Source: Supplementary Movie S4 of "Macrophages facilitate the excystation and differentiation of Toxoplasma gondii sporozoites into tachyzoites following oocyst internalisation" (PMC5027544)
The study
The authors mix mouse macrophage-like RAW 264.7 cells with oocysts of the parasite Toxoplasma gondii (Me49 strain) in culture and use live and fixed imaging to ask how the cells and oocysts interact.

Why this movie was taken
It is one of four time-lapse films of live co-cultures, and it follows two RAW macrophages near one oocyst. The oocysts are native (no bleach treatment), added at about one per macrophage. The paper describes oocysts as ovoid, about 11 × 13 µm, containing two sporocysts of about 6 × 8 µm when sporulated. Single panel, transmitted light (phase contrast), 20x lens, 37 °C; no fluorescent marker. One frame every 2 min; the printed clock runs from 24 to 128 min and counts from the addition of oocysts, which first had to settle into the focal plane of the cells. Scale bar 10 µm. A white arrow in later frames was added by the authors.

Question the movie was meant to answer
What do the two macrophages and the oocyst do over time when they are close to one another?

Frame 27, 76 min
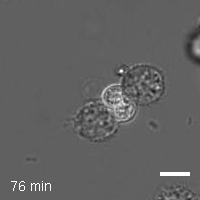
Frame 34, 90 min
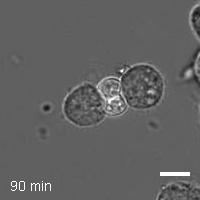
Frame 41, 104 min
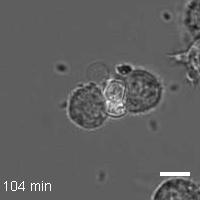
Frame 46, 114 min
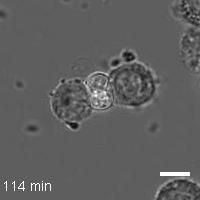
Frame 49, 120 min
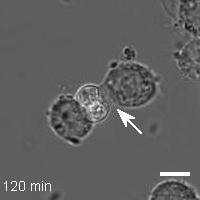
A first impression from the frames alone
Both cells hold the oocyst by its flanks and leave the poles bare: an unfavourable geometry that may explain the missing cup. Seen: from 64 min to the end the two contacts lie mostly along the long sides or at the waist, with the sporocyst axis running across the line joining the cells. Neither pole is visibly capped. The oocyst axis also turned largely in one sense from 24 to 76 min, from side by side through upright to tilted the other way, and then partly back. Established: the local shape a macrophage first meets strongly affects whether it engulfs or merely spreads on a particle, and flat or concave faces are generally harder than tips. Inference: binding at a flattened or concave waist, reinforced by a second cell on the opposite flank, could lock the oocyst in an orientation that neither cell can wrap. This offers a cause for the long hold without engulfment other than a failure of the phagocytic machinery.

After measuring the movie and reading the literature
Two macrophages grip one oocyst by its sides
In the single two-cell encounter filmed, two macrophages held a peanut-shaped Toxoplasma oocyst by its long sides for about an hour without swallowing it; whether that grip caused the failure was not tested.

What could not be tested comes first. Whether side-on contact prevents uptake needs many oocysts with known orientation, depth imaging and an actin marker. This paper's films offer one two-cell event and five other readable oocysts, only one of them engulfed. Their hand-scored angles carry 95% ranges of roughly 30-50°, so they neither support nor refute the idea.

What is seen is clear, in one event. From 64 to 114 min both macrophages sit broadside to the oocyst, median contact angles 86° and 87°, minimum 73°. With an unbiased circular mask the oocyst axis lies 88.8 ± 4.4° from the line joining the cells in 23 of 23 frames. Both poles lack cell-like texture. Contacts cover the waist and parts of both lobes. The trio turns partly together (r=0.82; frame steps r=0.58), and the axis turns back after 76 min and then forward again.

The second cell did not start the stall. Macrophage 1 was side-on at first touch, 88° at 26 min, and its distance to the oocyst centre never fell steadily: 9.0 µm early, 8.2-10.1 µm later. However, its angle wandered between 43° and 89° before the second cell arrived, and the apparent sporocyst separation fell to 8.5-13 px at 44-62 min. Tilt or blur then is possible, so a constant flank hold is shown only from 64 min.

No special cause is required, though one is not excluded. Over 40% of oocysts were merely attached at 1 h. In the same group's 2020 study of single cells, 13 of 42 started uptakes were unfinished at 240 min and 4 of 46 never started. Against my reading, the 42 had started by 45 min, so a long hold with no start is unusual, and orientation could underlie that spread. Even 'no cup' is unproven: fixed cells show nascent cups by actin staining (Fig. 3A) and thin pseudopodia around an attached oocyst (Fig. S2B) that phase contrast at 20x could miss.

The source paper describes this film as competition and stretching only; its figures viewed and live-imaging methods do not score orientation. The explanation itself is already in print as a suggestion for this system: 'length or width first' presentation. Related shape effects are established elsewhere. What is left is one measured example, worth testing by scoring orientation in the existing tweezers recordings.

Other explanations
1. Side-on geometry slows wrapping (the card), about 25%. For: tip-first uptake is easier in published particles and simulations; attachment at a concave zone failed in a UFO-shaped particle, as quoted; S3 oocyst D goes 38° to 80° and stays out. Not supporting: S1 oocyst A drifts from 80° to 36° and is still attached after about 44 min; S3 oocyst C at 22-28° is read as one of the caption's attached pair, but its identity over time is my inference; S3 oocyst E, the only engulfed one, goes from 24-31° to about 60° while wrapped, so it counts for neither side. With 2-4 px marking error the 95% ranges are wide (E 2-48° then 41-85°; A 61-90° then 15-57°).
2. Mutual obstruction by two cells, about 15%. For: stretched bridge from 118 min. Against as sole cause: macrophage 1 alone for about 30 min at a constant centre distance.
3. Hidden end-on contact in depth, about 5% for 64-128 min (separation median about 16 px), but open for 44-62 min when it drops to 8.5-13 px.
4. Mask coupling: excluded for the angle by the circular-mask repeat.

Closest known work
Nearest: PMC7248298 (opened), same group, parasite and cell line. It already suggests that uptake speed 'could rely on the way the oocysts were presented to macrophages (their length or width first)'. Same: the card's explanation, also as a suggestion. Different: orientation not measured in the text read; one cell per oocyst. Left as new: a measured contact angle over time in one two-cell event.
PMC3022777 (passages opened): Dictyostelium cups stall at the neck of budded yeast; pairs of macrophages pulling one red cell are recounted. Different: there a cup forms.
PMC2991294 (passages opened): tip-first versus side-first uptake of spheroids, simulated and cited.
PMC1458772: not in the open collection, known only through those papers.
PMC11025115: title and opening only.

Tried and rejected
Automatic cell segmentation failed in most of frames 1-22 and 47-53 and was replaced by hand marks. Movie S2's second arrowed oocyst looked like a sandwiched counterexample, but its outline is nearly round with no readable axis. Outline size and solidity were clipped or merged and are not used. My first report said the sporocyst separation showed the axis near the image plane; that holds only from 64 min. It also leaned on S1 and S3 angles as evidence against the card; their error ranges make them uninformative.

